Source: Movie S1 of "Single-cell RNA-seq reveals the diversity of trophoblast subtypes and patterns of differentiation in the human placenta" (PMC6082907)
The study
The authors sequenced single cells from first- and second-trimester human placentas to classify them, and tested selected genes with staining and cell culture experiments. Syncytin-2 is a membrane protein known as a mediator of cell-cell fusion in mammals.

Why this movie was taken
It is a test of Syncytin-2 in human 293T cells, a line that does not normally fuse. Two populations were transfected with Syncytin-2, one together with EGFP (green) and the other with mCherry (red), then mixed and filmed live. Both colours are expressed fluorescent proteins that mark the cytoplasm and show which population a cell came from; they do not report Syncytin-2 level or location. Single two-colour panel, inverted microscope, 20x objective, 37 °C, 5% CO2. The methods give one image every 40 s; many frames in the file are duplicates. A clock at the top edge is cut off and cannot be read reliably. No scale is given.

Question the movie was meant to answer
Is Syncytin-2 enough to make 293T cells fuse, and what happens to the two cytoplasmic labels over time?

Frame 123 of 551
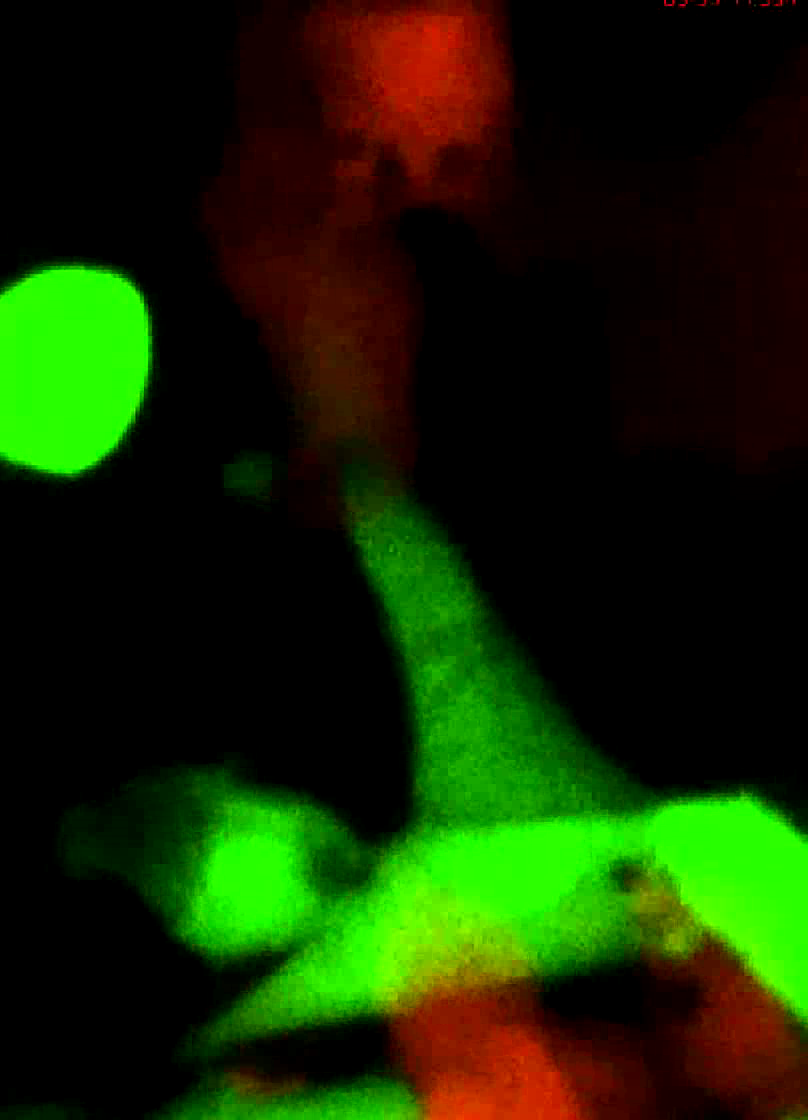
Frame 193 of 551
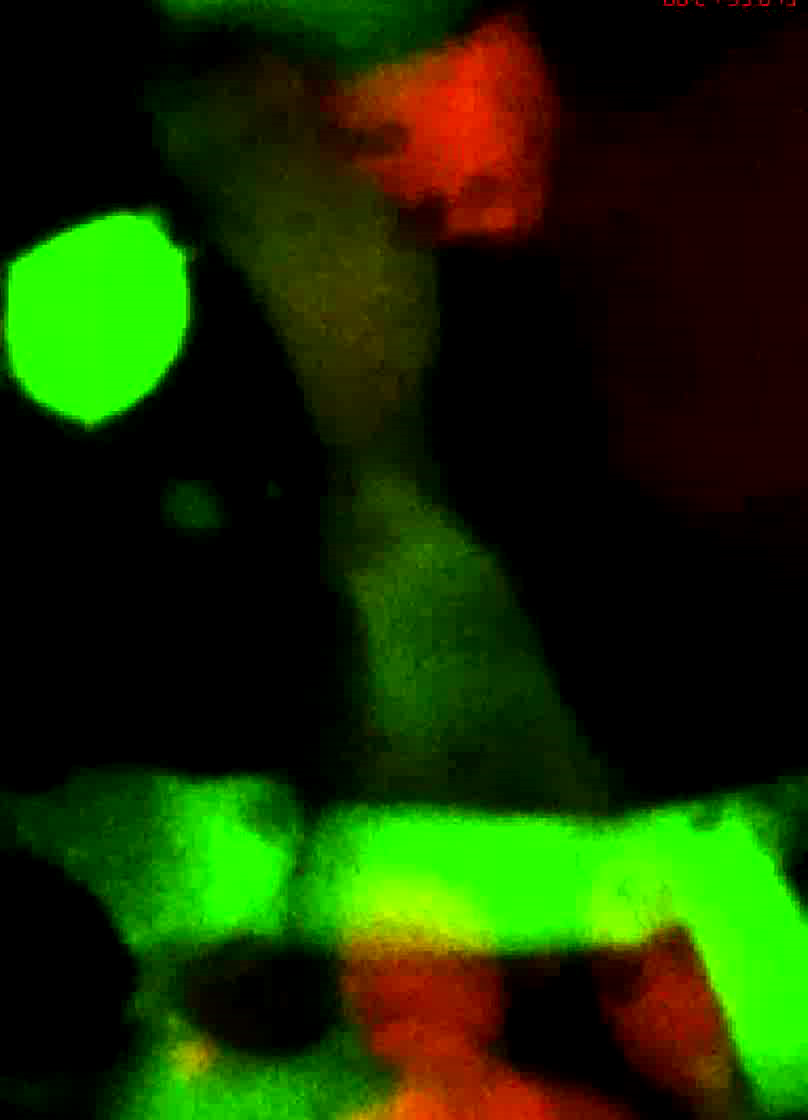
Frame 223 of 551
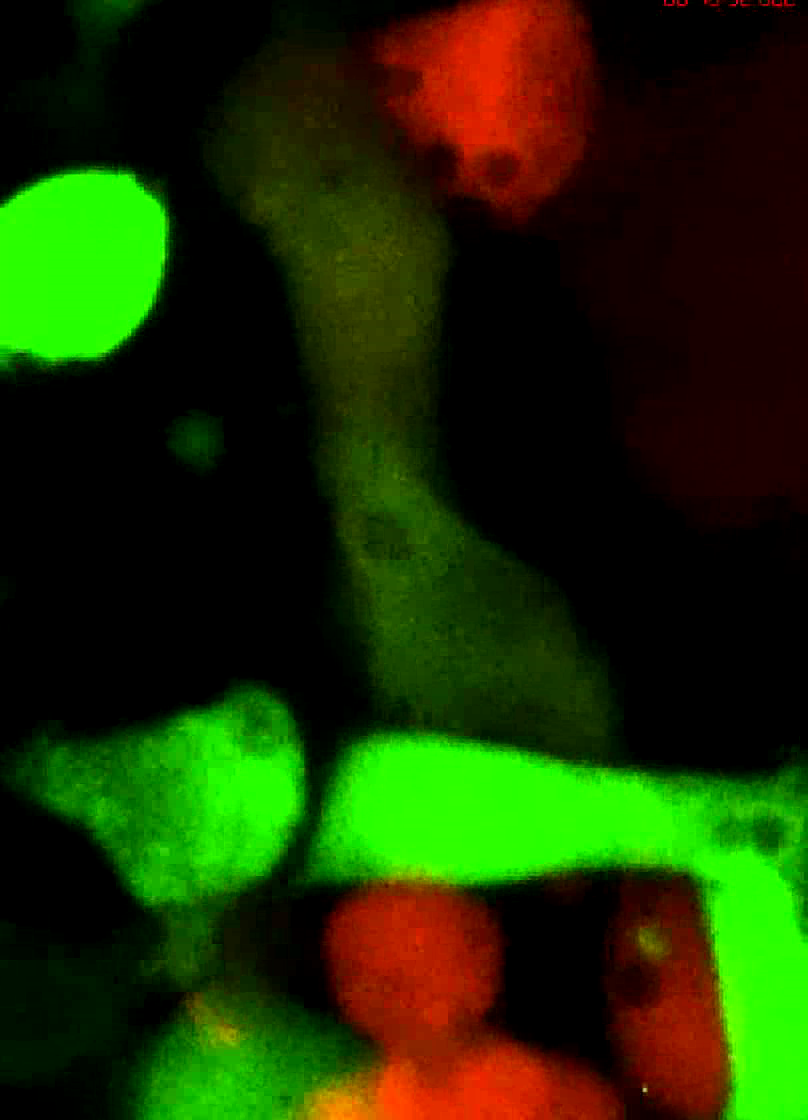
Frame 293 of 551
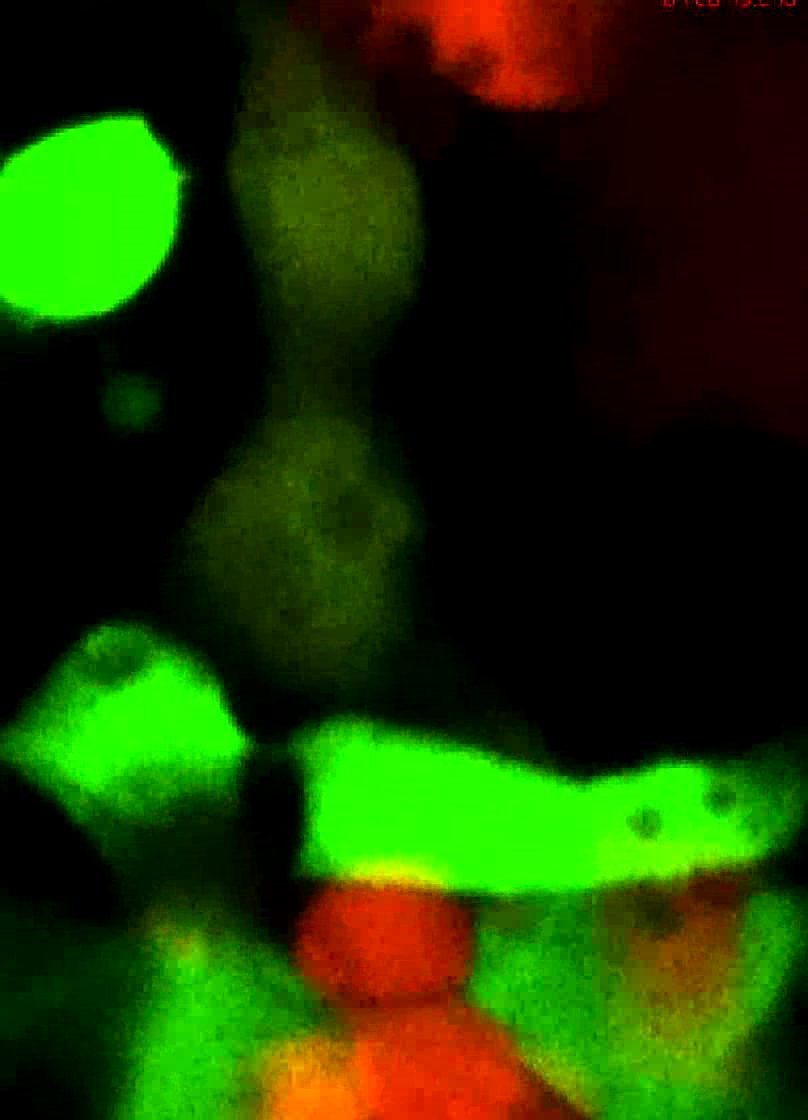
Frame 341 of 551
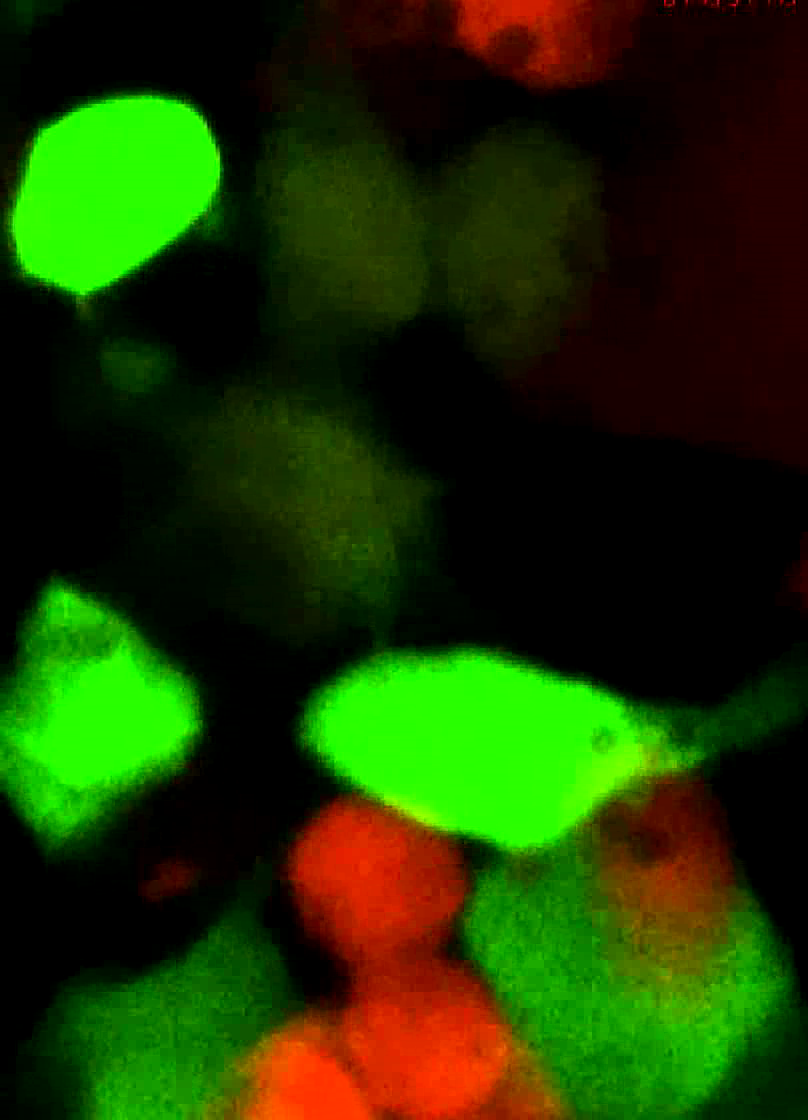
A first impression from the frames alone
EGFP floods a dark cell as its donor dims, while another touching EGFP body stays bright. Seen: at 236 the space is black and the arm is very bright. By 252 the space holds EGFP around a darker centre and the arm is much dimmer. By 268 to 283 the centre has filled and arm and space look like one cell. The horizontal EGFP body touching both keeps a sharp brightness step, so the dimming was local rather than a change in exposure. Inference: fusion with an unlabelled cell, with nuclear entry lagging. The abrupt donor loss makes this perhaps the best second fusion in the movie, and apparently one between a labelled and an unlabelled cell.

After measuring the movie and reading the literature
Green cell suddenly fuses with an unlabelled neighbour
In the Syncytin-2 movie a very bright green cell suddenly shares its green protein with a dark neighbouring cell, first around a darker disc that is probably its nucleus, which is the kind of fusion the same paper already shows in its second movie.

What cannot be shown comes first. The movies have no membrane or nuclear marker, no z-stack and no run without Syncytin-2, and the bright cells are clipped at 255. Membrane fusion, nuclear identity and Syncytin-2 as the cause are therefore inferred.

What is seen, in one event, is clear. In Movie S1 a dark gap beside a very bright EGFP arm reads zero green until frame 238, 9 at 239 and 33 at 241. This is the largest one-step green gain of the movie. An onset map shows 1,033 of 1,483 dark grid points rising together at 241, so no edge creeps in. A round disc stays darker and fills more slowly, with a fitted time near 7 minutes. The arm loses its saturation between 239 and 259 and ends near the brightness of the gap. Arm and gap then look like one broad body. Other green cells stay bright, so exposure did not change, and no mCherry enters.

Three measurements cut against the tidy story. The summed arm signal does not fall at onset; clipping may explain this, but EGFP conservation is not shown. The dark-to-bright ratio in the gap rises from 0.36 to about 0.6-0.7 and never reaches one, though no disc can be seen by 283-300. And the lag is clear in only one of three dark-cell fillings: in Movie S2 a darker core is visible early but the ratio hardly changes, and the second event in Movie S1 shows no disc.

The filling itself does repeat, three events in two movies, each with a donor that dims. The best reading is fusion, or a wide cytoplasmic opening, between an EGFP cell and an unlabelled neighbour (about 90%), the disc being the neighbour's nucleus (about 80%). A contribution from the clipped horizontal EGFP body cannot be excluded. Whether the neighbour carried Syncytin-2 is unknown.

It is ordinary in this paper's terms. The authors report that Syncytin-2 in one cell is sufficient for fusion with a non-expressing cell, in Movie S2 and Fig. S3a. The very event can be seen, unmarked, in Fig. 2g at 1 h 36 min and 2 h 08 min. Syncytin-dependent fusion with 293T partners is also known elsewhere (PMC11444194). All that is left as new is the timing of one lagging core, which slow passive entry of EGFP into a nucleus would predict.

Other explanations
1. The arm flattens or slides under the mCherry cells (about 4%). For: green is also seen over or under the red cells, and summed arm signal does not fall at onset. Against: tested with an onset map; 70% of dark points rise together at 241 instead of an edge sweeping across.
2. The disc is an overlying object or vacuole rather than a nucleus (about 20%). For: its ratio never reaches 1, and no clear disc in the other S1 event. Against: it fills in place within about 15 min, is about 100 px wide and round. Whether vacuoles stay dark was not measured, and one in the neighbouring body looks paler by 264, so I make no use of them.
3. Exposure, focus change or splice (about 1%). Against: reference cells steady.
4. The horizontal EGFP body is the donor or a co-donor (about 10%). For: it touches the space and clipping hides modest loss. Against: it stays at 255 to at least frame 313 while the arm drops.
5. Delayed opening of a daughter-cell bridge (about 3%). Not tested; earlier division was not traced.
6. A wide open tubular connection without complete fusion (about 5%). For: reported for other cell pairs (PMC10112890). Against: the parts end as one broad body.
7. The right-hand mCherry cell joined (about 3%). Against: no red gain in the space, red oval persists to the end.

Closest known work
Nearest, opened: PMC6082907 (the source), Movie S2/Fig. S3a. Same line, fusogen and outcome, a dark cell filled from a green one. Differs in that the recipient there is stated to lack Syncytin-2.
PMC11444194 (opened at passages): split-GFP, syncytin-dependent fusion of BeWo with 293T cells; same one-sided principle, other assay.
PMC9989925 (opened at passages): 293T cells transfected with syncytin-2 scored for fusion; no single-event filling in the passages read.
PMC10112890 (opened at passages): syncytin-linked open tubular connections between HEK293T and MDA-MB-231 without whole-cell fusion; a rival mechanism.
PMC6221100 (opened at passages): time-lapse osteoclast fusion with syncytin-1; other cells, no label filling in the passages.
Left as new: only the approximate timing of the lagging core in 1 event, which slower passive entry of EGFP into a nucleus (established knowledge) would predict. No paper measuring it at a Syncytin-2 fusion came up.

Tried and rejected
Exposure change or splice: rejected. Mass balance: not possible; summed arm signal does not fall at onset because or although it is clipped and partly out of frame. Entry site: brightening is too nearly simultaneous to locate it. mCherry uptake: none found. Nuclear lag as a general feature: narrowed, 1 of 3 events clear, weak by numbers in S2 and absent in the second S1 event. S2 segmentation failed at frames 76-88, so the earliest S2 core is judged by eye and by fixed windows, whose ratio stays about 0.24-0.47. Claim that vacuoles stay dark: withdrawn, unmeasured. First region for the second S1 event caught the donor, replaced. Clock unreadable. Fig. S3 PDF text empty, read as an image.

